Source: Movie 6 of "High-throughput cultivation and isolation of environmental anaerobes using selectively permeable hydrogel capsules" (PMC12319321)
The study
The authors trap single microorganisms in hydrogel capsules about 30–40 µm wide, each with a liquid core and a solid, selectively permeable shell, and incubate them without oxygen. They test the capsules with seven known strains and with microbes extracted from paddy soil.

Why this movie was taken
It belongs to a set (Movies 2–6) cited with the known-strain tests, in which each strain was encapsulated separately, incubated in its own medium and viewed by microscope. The available caption does not name the strain; Nitratidesulfovibrio vulgaris, a sulfate-reducing bacterium, is a tentative guess from cell shape and file order. The view is a single greyscale panel centred on one capsule, with no evident fluorescent marker. The printed clock runs from 0.28 to 5.25 s over 33 frames, about 0.16 s apart. Scale bar 10 µm. The bright spot at the right of the capsule is not identified.

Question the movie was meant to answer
How do the microbes inside the capsule behave over a few seconds, and where in the capsule are they?

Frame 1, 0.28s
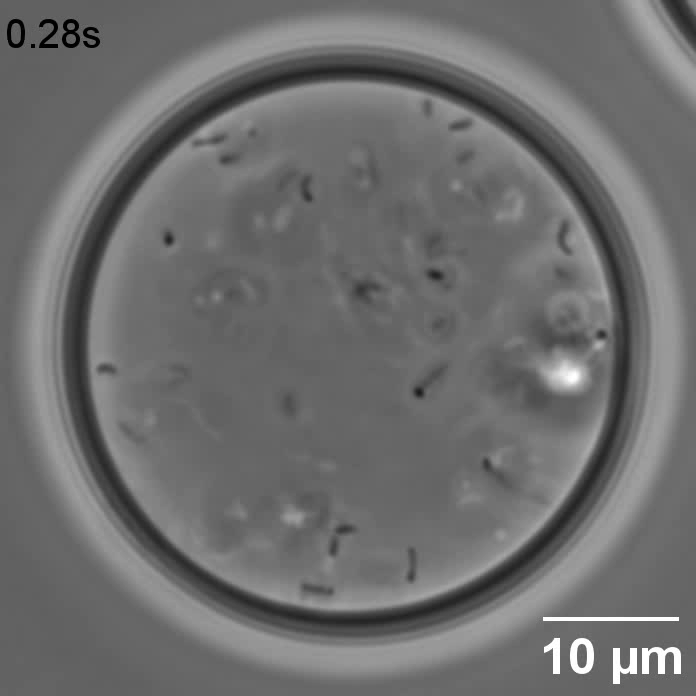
The capsule is a closed microculture: a liquid core where bacteria can grow and move, inside a hydrogel shell that should pass nutrients and waste but hold back cells. Because encapsulation aims for one founder per capsule, the population here is probably largely clonal, grown by repeated division without oxygen. If this is Nitratidesulfovibrio vulgaris, which is only tentative, other work shows that it oxidises substrates such as lactate while reducing sulfate to sulfide, and swims with a polar flagellum.

The core, about 38 µm across, already holds a few dozen cells, so growth is well beyond the founder stage. Sharp cells are short rods roughly 2 µm long, several of them curved like a comma, as beside the shell near the bright spot. Compact dark dots, one trailing a fainter rod, are probably cells tipped toward the viewer, while blurred rings and smudges are probably cells at other depths. The cells are spread through the core and along its inner edge rather than packed into one colony, and an angled pair near the bottom may be recently divided sisters.

The following seconds will test whether these cells swim, jiggle by Brownian motion or stay attached to the shell; one frame cannot tell. The bright body could be an aggregate, precipitate or bubble.

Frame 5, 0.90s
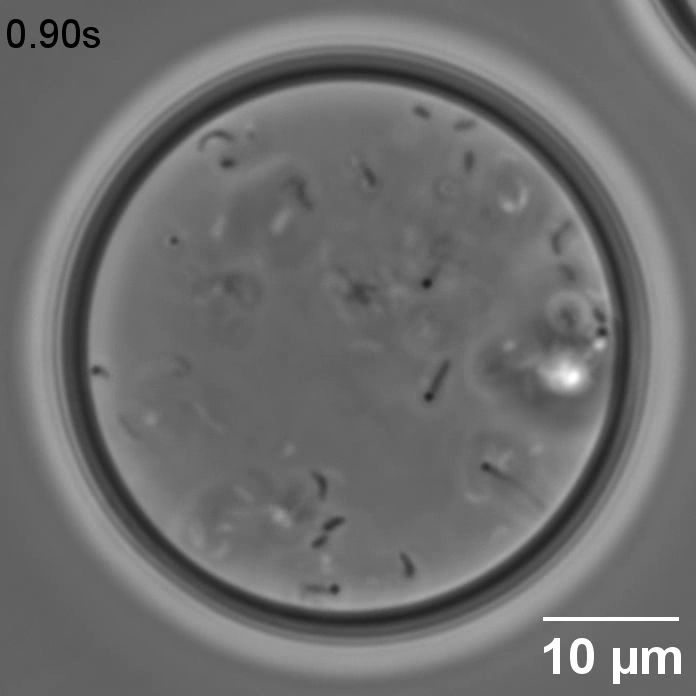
At least one bacterium is swimming. A curved rod in the open core comes into focus and travels about 6 µm toward the angled pair in 0.6 s, in nearly equal steps. That is roughly 10 µm/s, whereas Brownian motion would typically shift a cell this size by less than 1 µm. Its neighbours do not move with it, so flow is an unlikely cause. As it moves, its axis and apparent curve change, probably because the comma-shaped body rolls as a flagellum, not resolved here, drives it. This fits Nitratidesulfovibrio but does not identify it.

Most other cells only rock or turn in place, including those along the inner edge, so they may be tethered, pausing or jiggling thermally. The angled pair swings into a nearly end-to-end line while staying together, which supports unseparated sisters. The rod with a dark end near the core centre sharpens yet keeps its dot, so tipping alone may not explain that feature. The bright body stays put.

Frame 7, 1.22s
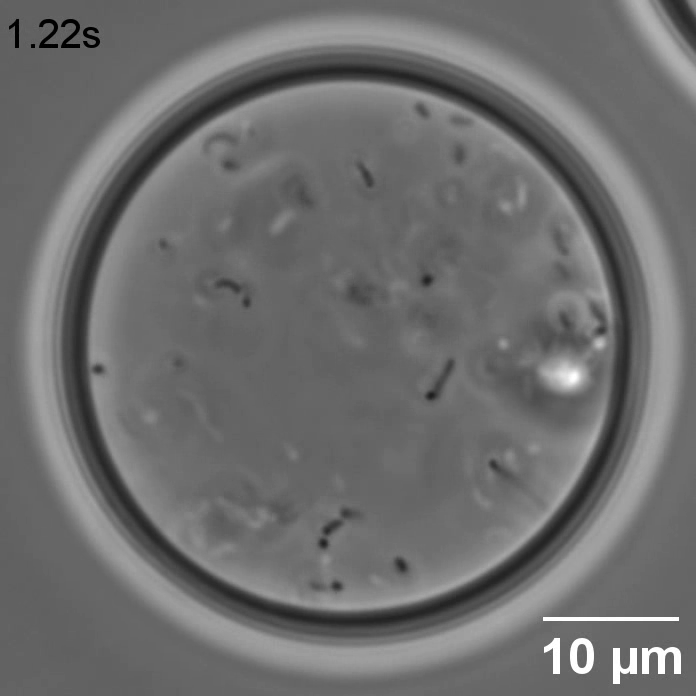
The swimming bacterium keeps its pace through the open core and reaches the angled pair. It covers about 3 µm in 0.32 s, roughly 9 µm/s, so its drive has been sustained for nearly a second. It turns from steep to nearly crosswise as it arrives, and now lies beside the pair like a third link. Whether it touches them or only overlaps at another depth is unclear.

This arrival weakens the case for sisters, because unrelated cells can also line up by chance. Still, the pair stays together while its lower cell foreshortens to a dot and its upper cell remains a rod, as a flexible junction would allow.

Across the core, a blurred smudge resolves into an arched cell with a smaller dark body at its end. These are probably a curved cell and a neighbour or unseparated daughter moving into focus, by swimming or by tilting. A rod near the bottom shortens, probably tipping toward the viewer, while the dark-ended rod and the cell at the left inner edge hardly move.

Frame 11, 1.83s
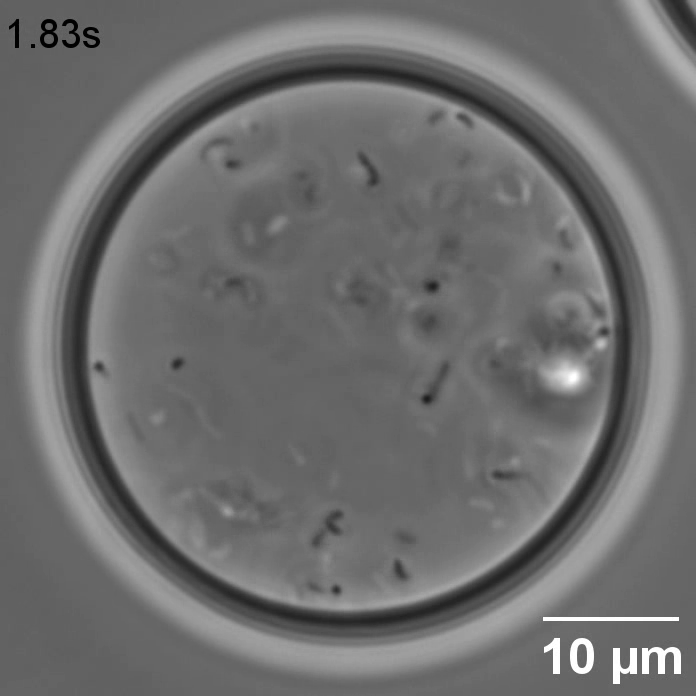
The swimming bacterium passes the angled pair and keeps going, so the three-link chain was only a brief meeting or an overlap in depth. It turns away and heads toward the rod near the bottom, slowing to about 5–6 µm/s beside the pair, then speeding up to roughly 10 µm/s as it leaves. Drag, steric contact or a brief change in flagellar drive could cause the dip, but so could a path tilted in depth, since the cell blurs as it goes.

The pair stays in place while its lower cell turns from a dot into a rod and its upper part opens into a hook. That hook may be a curved cell rolling or a third cell, so "pair" may undercount it.

Elsewhere, cells mostly reorient or change depth: the arched cell blurs, a smudge on the left sharpens into a compact cell, and the rod below the bright body swings crosswise. The dark-ended rod and left-edge cell shift very little, though the latter now shows a short tail, probably tilting in place.

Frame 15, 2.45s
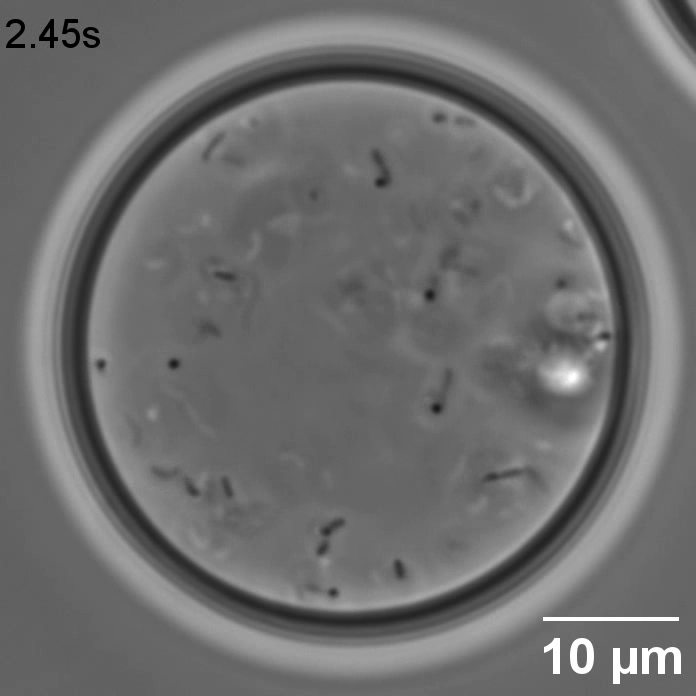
A second bacterium swims, so motility in this core is not confined to one cell. A curved rod comes into focus between the smudge at upper left and the compact cell below it, and moves about 3.5 µm toward the left wall in roughly 0.5 s (7–8 µm/s). It then blurs again, probably crossing the focal plane at an angle. The first swimmer fades beyond the rod near the bottom, with smaller projected steps, so it may be slowing or heading into depth.

At the lower left, a smudge resolves into a group of short rods that barely shift sideways. Compact cells elsewhere stay sharp, so these rods probably tilted or changed depth themselves.

A rod near the top gains a dark end, which revives tipping as the explanation for dark-ended cells that I doubted earlier. The hook closes into a curved rod still joined to the lower cell, favouring one rolling cell over a third. The left-edge cell loses its tail in place, as a wall-tethered or trapped cell would.

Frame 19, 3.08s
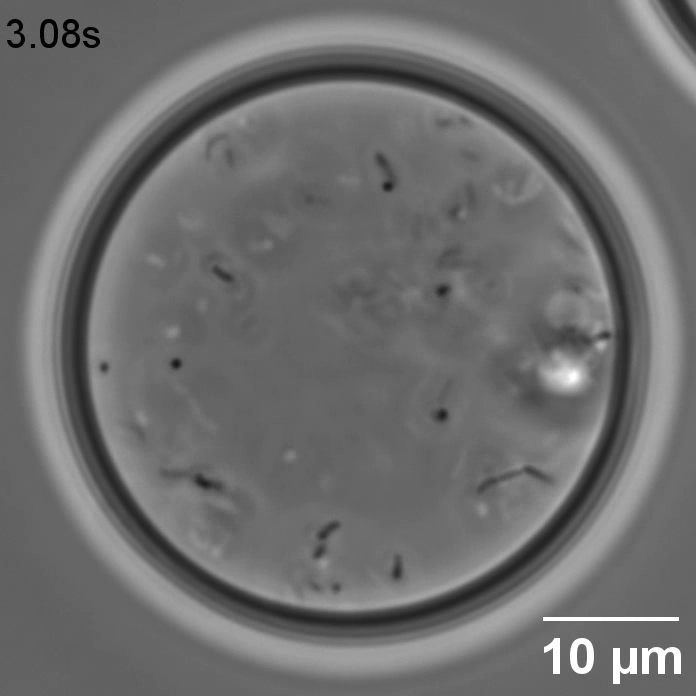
The second swimmer keeps going toward the left wall as it leaves the focal plane, its dark image turning pale within one step and reappearing about 2–3 µm farther along. The change of contrast blurs the exact step, but the pale body is very probably the same cell. From 2.76 s it hardly advances and shrinks to a compact spot at 2.92 s, as a rod turning end-on would; it may be pausing or swimming in depth. A dark compact cell also appears beside the chain below the bright body for a single frame (2.76 s), so some cells can cross the focal plane within about 0.3 s.

Most other cells reorient and shift by about 1 µm or less, as thermal motion alone could produce. At the lower left, the short rods pivot until they overlap in a dark cluster with a thin tail, so they are mobile neighbours rather than a fixed colony. Below the bright body, a faint second arm sharpens into a bent, two-armed chain about 6 µm long, probably daughters still joined after division, though overlap remains possible.

The dark-ended rod near the centre loses most of its rod while its dot stays, which supports tipping. Near the upper-left wall, a rod opens into an arch, as a rolling comma-shaped cell would.

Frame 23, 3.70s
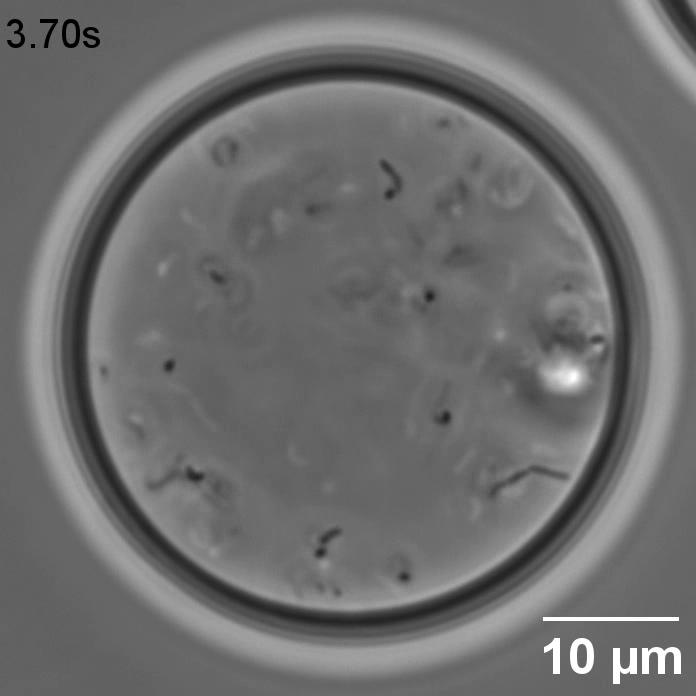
Some bacteria swim outside the focal plane while most of the population only tilts, rolls and drifts. The second swimmer, still pale and out of focus, opens from a spot into a curved body and then moves about 1.5 µm closer to the left wall between 3.39 and 3.70 s, so its halt ends. A fainter, broad pale patch, probably a cell far from focus, leaves the area above the lower-left group and travels about 4 µm toward the core centre in 0.5 s, roughly 8 µm/s. Swimming in depth is therefore present, though it remains confined to a minority here.

The two-armed chain below the bright body gives the best evidence of cells joined together. Both arms shift up to 1 µm toward the shell and keep a bend of about 130°, as daughters still linked after division would. Two unconnected, overlapping cells would be less likely to move in step, although contact is still not proven.

Near the top, the dark-ended rod opens into a hook, probably a comma-shaped cell rolling or a pair flexing at its junction. The rod near the bottom shrinks to a dot within about 0.3 s, as if turning end-on, and the left-edge cell fades in place, so if it is tethered, it can still tilt or shift in depth.

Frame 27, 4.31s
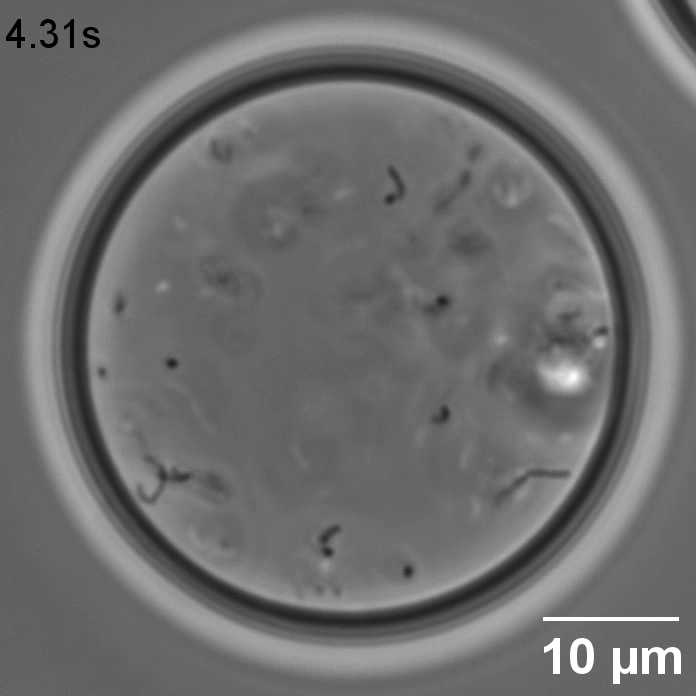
The second swimmer reaches the core margin. Out of focus and pale at first, it advances toward the left wall, returns to focus as a dark rod by 4.15 s and turns along the wall, covering about 4 µm in 0.6 s, or 6–7 µm/s. That is too far and too directed for thermal motion. A separate pale spot farther inside shifts much less, so it is another cell. The broad, defocused patch also keeps crossing the open core by about 4 µm, probably a further swimmer at another depth.

Most cells still only reorient. The two-armed chain below the bright body turns slightly as a unit; both arms rotate the same way while the bend stays near 130–140°, which strengthens the case for unseparated daughters joined at a fairly stiff junction.

In the lower-left group, the thin tail curls steadily over about 0.5 s into a hook roughly 3 µm long, while short dark cells stay beside it. This is probably a comma-shaped cell rolling to show its curve, perhaps still linked to neighbours. Near the upper right, smudges resolve into a slanted rod with a compact body beyond it. The left-edge cell darkens again in place, supporting tethering or confinement with tilting.

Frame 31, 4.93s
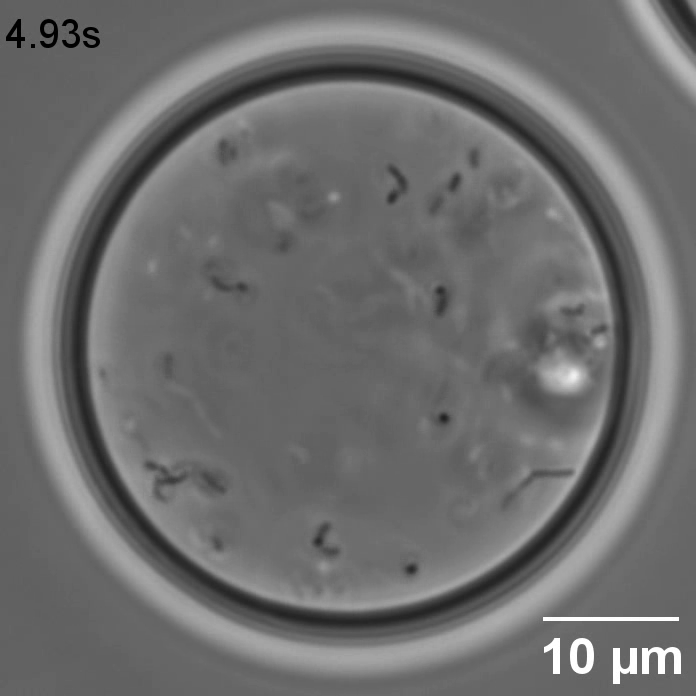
The second swimmer now follows the wall. After 4.31 s it fades but remains traceable as a faint dark body along the left and upper-left margin, about 1–2 µm inside the inner edge, and covers some 5–6 µm in 0.6 s (about 9 µm/s). Such wall-following is known from other flagellated bacteria, such as E. coli, which swims along adjacent surfaces [PMC4438609]; here it shows that the margin is also a route for motile cells. The pale spot nearby is a different cell and drifts only about 1.6 µm.

Neighbouring bacteria tilt independently, which points to motion of individual cells rather than of the capsule. Right of centre, the comma-shaped dark-ended cell closes into a dot while the compact cell above it swings upright and opens into a rod. A focus shift or shared flow would not easily produce such opposite changes; thermal rotation probably does, though weak flagellar activity remains possible.

The pair near the bottom folds at its junction into a V of roughly 80° yet stays together, as flexibly joined sisters would, whereas the two-armed chain keeps its bend. The slanted rod at upper right shows two short segments, probably constricted or joined daughters coming into view. The lower-left hook holds until 4.62 s, then the group rearranges within one step, so its neighbours are loosely arranged.

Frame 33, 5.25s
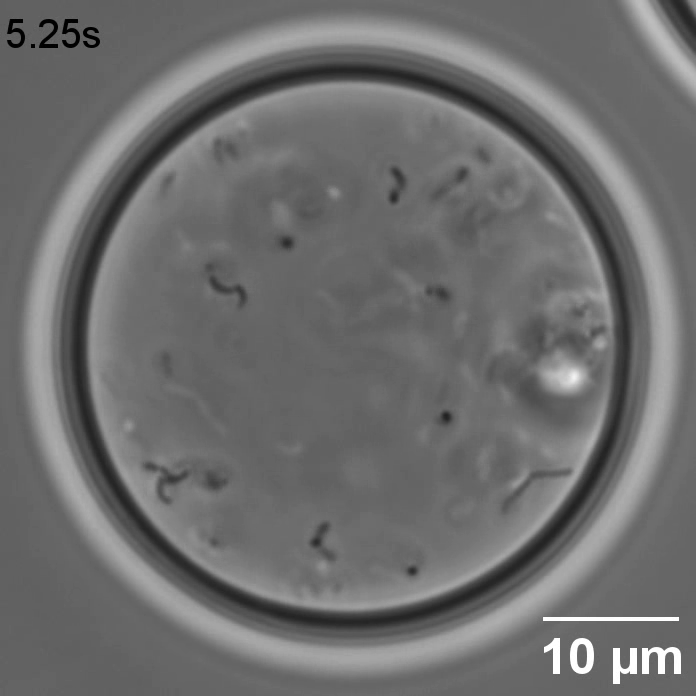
The second swimmer continues along the wall and comes back into focus. The faint body beside the upper-left margin sharpens into a dark rod aligned with the wall by 5.25 s, about 4 µm farther on in 0.3 s, or roughly 13 µm/s, although blur makes each step uncertain. Directed swimming therefore lasts to the end of the movie. The broad, defocused patch below the centre of the core also moves on slightly.

Most other bacteria rotate individually. Between the centre and the upper-left wall, at the site of the arched cell with a dark end body seen at 1.22 s, an arched cell gains a downturned end over 0.3 s and becomes a wavy form about 4 µm long. This is probably two comma-shaped daughters still joined end to end and rolling into view, although a single longer, twisted cell would look similar.

Above it, a smudge sharpens through a short rod into a dot, while the upright cell right of centre folds down crosswise, again mostly in place. The two-armed chain keeps its bend. At upper right, the gap in the slanted rod becomes less distinct, so the earlier reading of two segments is less secure.

Over these 5 s, the cells occupy both the open core and its margin. A few swim, most reorient in place, and some probably remain joined after division.

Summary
The capsule confines a small bacterial population in a liquid core about 38 µm across, inside a hydrogel shell designed to pass solutes and retain cells. The few dozen rods, many comma-shaped, are probably descendants of one founder. The movie shows neither that growth nor any division.

From 0.28 to about 1.83 s, one curved rod swims through the open core at about 10 µm/s, slows beside the angled pair near the bottom, passes it and fades by 2.45 s. A second swims toward the left wall from about 1.98 s, leaves focus, hardly advances from 2.76 to 3.39 s, then resumes, reaches the wall by 4.15–4.31 s and follows it at roughly 10 µm/s to 5.25 s. Fainter defocused bodies, probably cells at other depths, also cross the core (about 0.90–1.37 s; 3.23–5.25 s). Most cells tilt, roll and drift independently, probably by thermal motion, so rods become dots (bottom, 3.08 to 4.31 s) and curves open into hooks or waves (4.31, 5.25 s). A two-armed chain below the bright body keeps its bend from 3.08 s onward, probably as unseparated daughters. No cell is seen crossing the shell.

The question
The movie answers this partly. Location is fairly clear: the bacteria occupy both the open core and its inner margin, singly, in apparent pairs and in a loose lower-left group, rather than in one compact colony (0.28, 3.08, 5.25 s). None is recognisable within the shell. Because cells enter and leave focus, their depth and any contact with the shell remain uncertain.

Behaviour is mixed: a minority swim, best shown by the first cell from 0.28 to 1.83 s and by the second from 1.98 to 5.25 s; most reorient nearly in place throughout. The second cell's track passes through out-of-focus stretches, so its identity is very probable rather than certain. Cell shape and motility fit Nitratidesulfovibrio but do not identify it.

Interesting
1. Few cells swim at any moment, and one seems to run, halt for about 0.6 s and run again. Genetically similar cells may differ in flagellation or energy supply, or may swim in bouts; the halt could also be swimming in depth. I am confident about the first run and the final wall-following run, less so about the fraction that swims. Longer three-dimensional tracking, flagellar staining and a non-motile mutant would test this.

2. Some cells hardly move. The left-edge cell shifts by well under 1 µm from 1.22 to 4.31 s, as does a compact cell deeper in the core; free diffusion would typically carry a rod this size 1–2 µm. Tethering, drag near the shell or a viscous core could explain it, but another cell swims along the same wall, so the margin does not trap every cell. Confidence is low to moderate, because there are few cells and depth is unseen. Tracer beads and core viscosity measurements would separate these.

3. Linked cells may differ in stiffness: the two-armed chain keeps a bend of about 130° from 3.08 to 5.25 s while turning by roughly 25°, whereas the pair near the bottom folds from nearly straight to about 80° (3.08 to 4.78 s). This could reflect different stages of daughter separation. Confidence is low to moderate, because projection and overlap can mimic linkage and bending. Membrane staining and time-lapse through division would test it.

